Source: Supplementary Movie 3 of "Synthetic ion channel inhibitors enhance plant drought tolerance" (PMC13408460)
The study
The authors test two related synthetic compounds, NS5806 and UA49, developed as candidate inhibitors of plasma membrane voltage-dependent K+ channels, on Arabidopsis thaliana guard cells, the paired cells around each stomatal pore.

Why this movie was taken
It is the UA49 member of a set of three (mock, NS5806, UA49). Leaf epidermal strips from wild-type (Col-0) plants expressing the cytosolic FRET calcium sensor NES-YC3.6 were kept in light for 3 h, then imaged before and after 10 µM UA49 (0.2% DMSO) was added at 0 s. Single cropped panel. False colour shows the cpVenus/CFP ratio; a higher ratio means higher cytosolic calcium. The description says black is low and white is high, but the frames use a dark purple to yellow scale, presumably low to high. Images every 5 s; printed clock from -600 to 600 s. The stated scale bar is 20 µm, but none is evident in the frames checked. Which of two microscopes was used is not stated.

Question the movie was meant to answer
Does the cytosolic calcium signal in guard cells differ before and after UA49 is added, and if so, when and how?

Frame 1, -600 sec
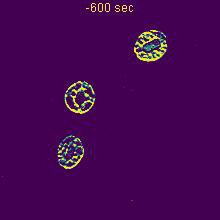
Three stomata are visible, each a pair of guard cells around a pore that sets gas exchange and water loss. In guard cells generally, light activates plasma membrane H+-ATPases. The resulting hyperpolarization draws K+ in through voltage-gated channels, anions and water follow, and turgor bows the cells apart. Closing runs the other way: anion channels depolarize the membrane and K+ leaves through outward channels. Cytosolic calcium feeds into this by restraining the pump and inward K+ channels and promoting anion efflux, and is itself sensitive to membrane voltage. A compound designed to block K+ channels could therefore disturb calcium indirectly, or act on another target; UA49 is the test, still 10 minutes away.

After 3 h of light these cells should be primed for opening, though pore width is hard to judge here. NES-YC3.6 reports from thin cytosol squeezed around vacuole and chloroplasts, which probably explains the bright rims and broken interior mesh. The ratio is high along much of the upper two stomata and patchier and lower in the lowest one, so the stomata may not share one calcium level before treatment. Noise in thin, dim cytosol could also create such patches, and one frame cannot separate steady calcium from a transient. The surrounding epidermis gives essentially no readout, perhaps through masking or weak signal.

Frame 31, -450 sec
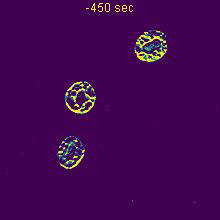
The guard cells hold a broadly steady calcium baseline over these 150 s, with no rise or fall sweeping through any pair. The cpVenus/CFP ratio stays high along much of the upper two stomata and lower and patchier in the lowest, so that difference is more persistent than single-frame noise. It could reflect different resting calcium, but also weaker sensor signal or a different focal depth.

Within each stoma, short stretches of cytosol brighten, fade and reconnect, including the outer edge of the uppermost one, which is dimmer now. These shifts are no larger than the flicker around them. Streaming and small movements of chloroplasts and vacuole probably reshape the thin cytosol, with ratio noise added. In other work, guard cells in freshly prepared strips often show spontaneous calcium oscillations, while those of stomata already opened in light do not (PMC9313475). The quiet here fits the 3 h of light, though strands already at the top of the scale could hide a further rise. The stomatal outlines barely change, giving no sign of a large turgor shift before UA49.

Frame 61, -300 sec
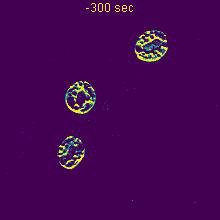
The guard cells are still holding their calcium baseline, now halfway through the pre-treatment period, with one small exception. In the lowest stoma, the guard cell on its patchy flank brightens from about -330 s, peaks at -315 s and is back at baseline by -300 s, while its partner changes much less. This is probably a brief spontaneous calcium rise confined to one cell; a small focus shift could also contribute, because one cell of the middle stoma gains slightly at the same time. A quick return means that Ca2+-ATPases and H+/Ca2+ exchangers, which in plant cells generally remove calcium from the cytosol, can clear a small load within tens of seconds.

Elsewhere no rise or fall lasts or spreads through a guard cell or pair. The middle stoma's flank on the side of the uppermost stoma drops in ratio, recovers and drops again, which is local flicker in thin cytosol rather than a calcium decline. The near-constant ratio in the other cells suggests that leak and removal are in balance. Stomatal outlines hold, so no large turgor change is evident.

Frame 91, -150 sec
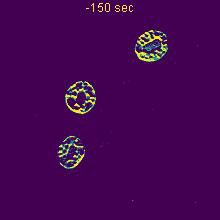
The guard cells show no further calcium transient: across these 150 s the cpVenus/CFP ratio neither climbs nor falls through any whole cell or pair. The uppermost stoma's outer edge dims and then brightens again, and the middle stoma's internal strands break and rejoin around the pore, as expected if thin cytosol is reshaped between organelles and read out noisily. The lowest stoma stays patchy and at the lowest ratio of the three, and the brief one-cell rise it showed near -315 s has not recurred, so that event was isolated rather than the start of an oscillation.

The uppermost stoma keeps an intermediate ratio between its two guard cells. An open pore holds no cytosol, so this is probably out-of-focus light or wall autofluorescence rather than a low-calcium compartment. Outlines remain stable, with no sign of large turgor change. With 150 s left before UA49, a coordinated change across a pair would stand out from this local flicker.

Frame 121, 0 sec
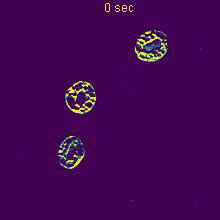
The guard cells reach the moment of UA49 addition on their calcium baseline: in these 150 s no rise or fall in the cpVenus/CFP ratio lasts or spreads through a cell or pair. The lowest stoma ends with a weaker mesh in the guard cell facing away from its patchy flank, and the uppermost stoma's outer edge dims again. Similar losses came and went earlier, so neither is yet a calcium decline. The uppermost pair has drifted down by about 5% over the whole ten minutes, slowly enough to be bleaching or settling of the sample. The middle stoma's signal-free centre and all three outlines hold, with no sign of large turgor change.

Ten minutes without a transient shared by a pair, and with only one brief rise in a single cell, make these cells their own reference; small spontaneous events can evidently occur. This frame cannot show a drug effect, since UA49 must first reach its targets. Because many strands already sit at the top of the scale, a fall in calcium would be easier to see than a further rise.

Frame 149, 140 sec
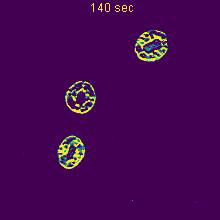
The guard cells of the lowest stoma show the first coordinated calcium rise of the movie, about two minutes after UA49. A smaller event comes first: the cell on its patchy flank gains from about 80 s, peaks at 95 s and falls back by 110 s, while its partner stays level, much like the brief one-cell rise before treatment. From about 125 to 130 s both cells climb together, and by 140 s high ratio fills much of both and rings the rim. The cell facing away from the patchy flank, whose mesh was weak at 0 s, gains most.

In eudicots, the two guard cells of a mature pair are generally isolated from each other, with no open cell-to-cell channels (PMC11883054), so a near-simultaneous rise suggests a shared stimulus rather than calcium passing directly between them. UA49 may be altering membrane voltage or acting on another target, letting calcium in through plasma membrane channels or out of stores. A spontaneous transient remains possible until the rise proves lasting, although the outline holds.

The uppermost stoma may be starting too: its outer guard cell steps up at 120 to 125 s and partly falls back by 135 s, while its partner is still near baseline. The middle stoma has not changed.

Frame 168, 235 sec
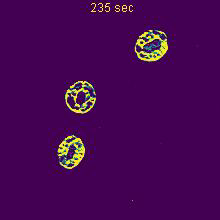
Calcium elevation spreads to all three stomata over this interval. In the uppermost pair, the cell facing the other stomata climbs sharply at 145 to 150 s and stays raised, filling one end, while its outer partner rises by 185 s, falls most of the way back between 205 and 220 s, then climbs again. The lowest pair stays above its pre-treatment level but unevenly, weakening near 155, 180 and 220 s and fullest at 235 s. The middle pair joins last: both its cells leave baseline from about 205 s, and by 235 s their rim and the ring around the pore are more continuous than at any time before UA49.

Persistence and spread make a chance transient unlikely, and the stagger argues against a field-wide focus or illumination shift. UA49 is probably tipping the balance toward calcium entry or store release over removal, with each stoma responding at its own pace. The outer cell's dip is far larger than its baseline flicker and is not shared by its partner, so calcium probably fluctuates within single cells on top of the rise, as guard cells do under other stimuli. Outlines hold, so no large turgor loss accompanies the rise yet.

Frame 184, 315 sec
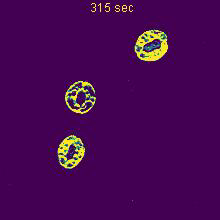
The uppermost stoma's guard cells drive their calcium elevation further, and the two cells do not move in step. The cell on the side with the already filled end gains further from about 275 s and is almost uniformly high by 290 to 300 s, while its partner peaks near 260 s, drops back by 275 s and fills again by 315 s. That fits guard cells each handling calcium themselves even when exposed to the same compound.

The middle pair now shows a distinct calcium peak: both its cells are highest near 245 s, then fall by 290 s, one of them to baseline, before that cell climbs again at 310 s. The lowest pair also crests near 250 s and eases slightly while staying high. These crests fall close together in three stomata, so a shared influence such as mixing of the compound or a slight focus shift may contribute, though one uppermost cell does not follow. Rises and dips on this scale favour irregular calcium fluctuations over a smooth climb.

A raised level between them implies influx or release outpacing removal. Outlines hold. Even with a calcium rise, ABA takes about 290 s to half-close stomata in intact leaves (PMC6771588), so closure might not show yet.

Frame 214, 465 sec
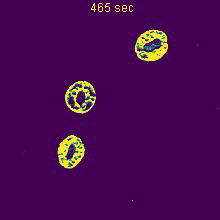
The guard cells of the uppermost and lowest stomata now hold calcium at a sustained high level, and the middle pair is climbing toward them. The lowest pair fills from about 320 s and stays full to 465 s, with only small gaps shifting. The uppermost pair is filled on both sides of the pore, although its outer cell dips between about 390 and 425 s and recovers by 430 s while its partner stays high. No dip empties a whole pair, so removal by pumps and exchangers has probably not caught up with continuing entry or release.

The middle pair's calcium rises in waves that do not coincide in its two cells: the cell nearer the uppermost stoma crests near 375 and 440 s, its partner near 330 and 400 s, each higher than anything before UA49. By 465 s both carry a thicker, more continuous cytosolic rim and pore-side ring, though large gaps remain. This pair is slower and weaker than the others, but it is responding. Fluctuations out of step between sister cells point to calcium handling within each cell rather than a change of focus.

In other work, raised calcium activates anion channels and promotes closure, yet these outlines hold. Closure may simply lag, or blocked K+ efflux could be slowing it; this movie cannot tell.

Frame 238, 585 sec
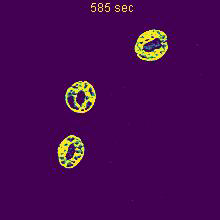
The guard cells of the uppermost and lowest stomata keep calcium elevated to almost ten minutes after UA49, but both pairs are easing off their peaks. In the lowest stoma, the cell facing away from the patchy flank declines from about 490 s to 540 s and then levels off, while its partner stays mostly filled until about 540 s and then slips a little. In the uppermost stoma, the cell facing the other stomata loses ground gradually to 585 s and its outer partner holds.

The middle pair moves the other way. Its ratio keeps rising to 585 s, most clearly in the guard cell nearer the uppermost stoma, while its partner holds an earlier gain despite its large gaps. Opposite trends in one field make uniform bleaching or a focus change a poor explanation, so pumps and exchangers may be starting to catch up in the pairs that rose early while entry or release still wins in the late one.

In this movie, calcium rises in a lasting way only after UA49, beginning at about two minutes, staggered between stomata and sustained with irregular fluctuations. The companion mock movie shows no lasting rise in its three stomata, only brief transients in one, so solvent and handling are unlikely causes. Outlines still hold, so raised calcium has not produced visible closure within this window.

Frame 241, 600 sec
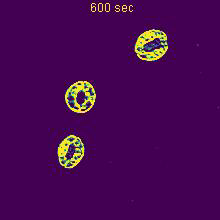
The guard cells end the movie with calcium raised in all three stomata, and these last 15 s bring no change shared between them. The uppermost pair keeps high-ratio cytosol on both sides of the pore, slightly thinner in the cell facing the other stomata. The lowest pair stays uneven, one cell mostly filled and its partner gapped, so its partial decline goes no further. Ten minutes after UA49, entry or release in these two pairs has probably come close to a new balance with removal, rather than calcium being cleared back to baseline.

In the middle stoma, strands now divide the large gap in the cell farther from the uppermost stoma, and that cell's ratio rises to match its partner. With both cells high, the pair stands at about its highest level of the movie, so its response is later and weaker but shared by both guard cells. Outlines still hold, so any closure would have to come later.

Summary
Guard cells set stomatal aperture through turgor. Pumps and K+ uptake open the pore, anion and K+ loss closes it, and cytosolic calcium generally favours closing. From -600 to 0 s, these light-treated cells held their calcium baseline: the NES-YC3.6 ratio flickered locally in thin cytosol, apart from one brief rise in a single cell of the lowest stoma near -315 s. After UA49, the lowest pair rose from about 130 s, after a small one-cell rise at 95 s. The uppermost followed at 140 to 150 s, after a one-cell step at 120 s. The middle pair left baseline from about 205 s, peaked at 245 s, fell back, then climbed in waves to its highest level at 600 s. The lowest and uppermost pairs were high from about 320 s and eased partly after about 490 s, in one cell more than its sister. UA49 probably shifts the balance toward calcium entry or store release over removal. Outlines stayed stable, so no clear closure followed.

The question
Yes, the signal differs: cytosolic calcium rises after UA49 in all three stomata and stays up to 600 s. Onset is about 130 s (lowest), 140 to 150 s (uppermost) and 205 s (middle), with half of the rise reached near 165, 250 and 345 s. The rise is sustained, with irregular single-cell fluctuations rather than a regular rhythm. The -600 and -150 s frames show the baseline, 140 s the first shared rise, 235 s all three raised, and 465 and 600 s the plateau, its partial decline and the late middle rise. The companion mock movie shows no lasting rise in three stomata, only brief transients in one before and after DMSO, so solvent or handling is an unlikely cause. In the NS5806 movie, two of three stomata rise strongly, later and still climbing at 600 s. Clipping at the top of the scale hides true amplitude.

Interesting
1. Stomata respond at different speeds: the lowest and uppermost start within about 20 s of each other, the middle a minute later and more weakly. This could reflect compound access, resting membrane voltage or sensor visibility. I am confident of the late middle response but not its cause, with only three stomata. Unclipped per-cell traces from many stomata, with voltage recording, would test it.

2. Sister guard cells differ: the uppermost outer cell rises and dips while its partner climbs steadily, the middle cells crest at different times after 300 s, and the lowest pair declines unevenly. Each cell probably controls its own calcium entry and removal. Confidence is moderate, because focus and organelle position could contribute. Confocal stacks and separate traces for each sister cell would test this.

3. Calcium rises and stays high, without visible closure. Other inhibitors of guard cell K+ channels, the catechin gallates, instead suppressed calcium oscillations and Ca2+-permeable currents (PMC9313475), so K+ channel block alone does not predict this rise and UA49 may act on another target. With ABA, stomata showing calcium signals half-close in about 290 s (PMC6771588), less than these cells' 400 s or more of raised calcium. K+ efflux may be blocked, or this pattern may not activate anion channels. Confidence is moderate for the observation and low for the mechanism. Longer aperture measurements, *gork* and *slac1* mutants, and external calcium chelation would help separate these.

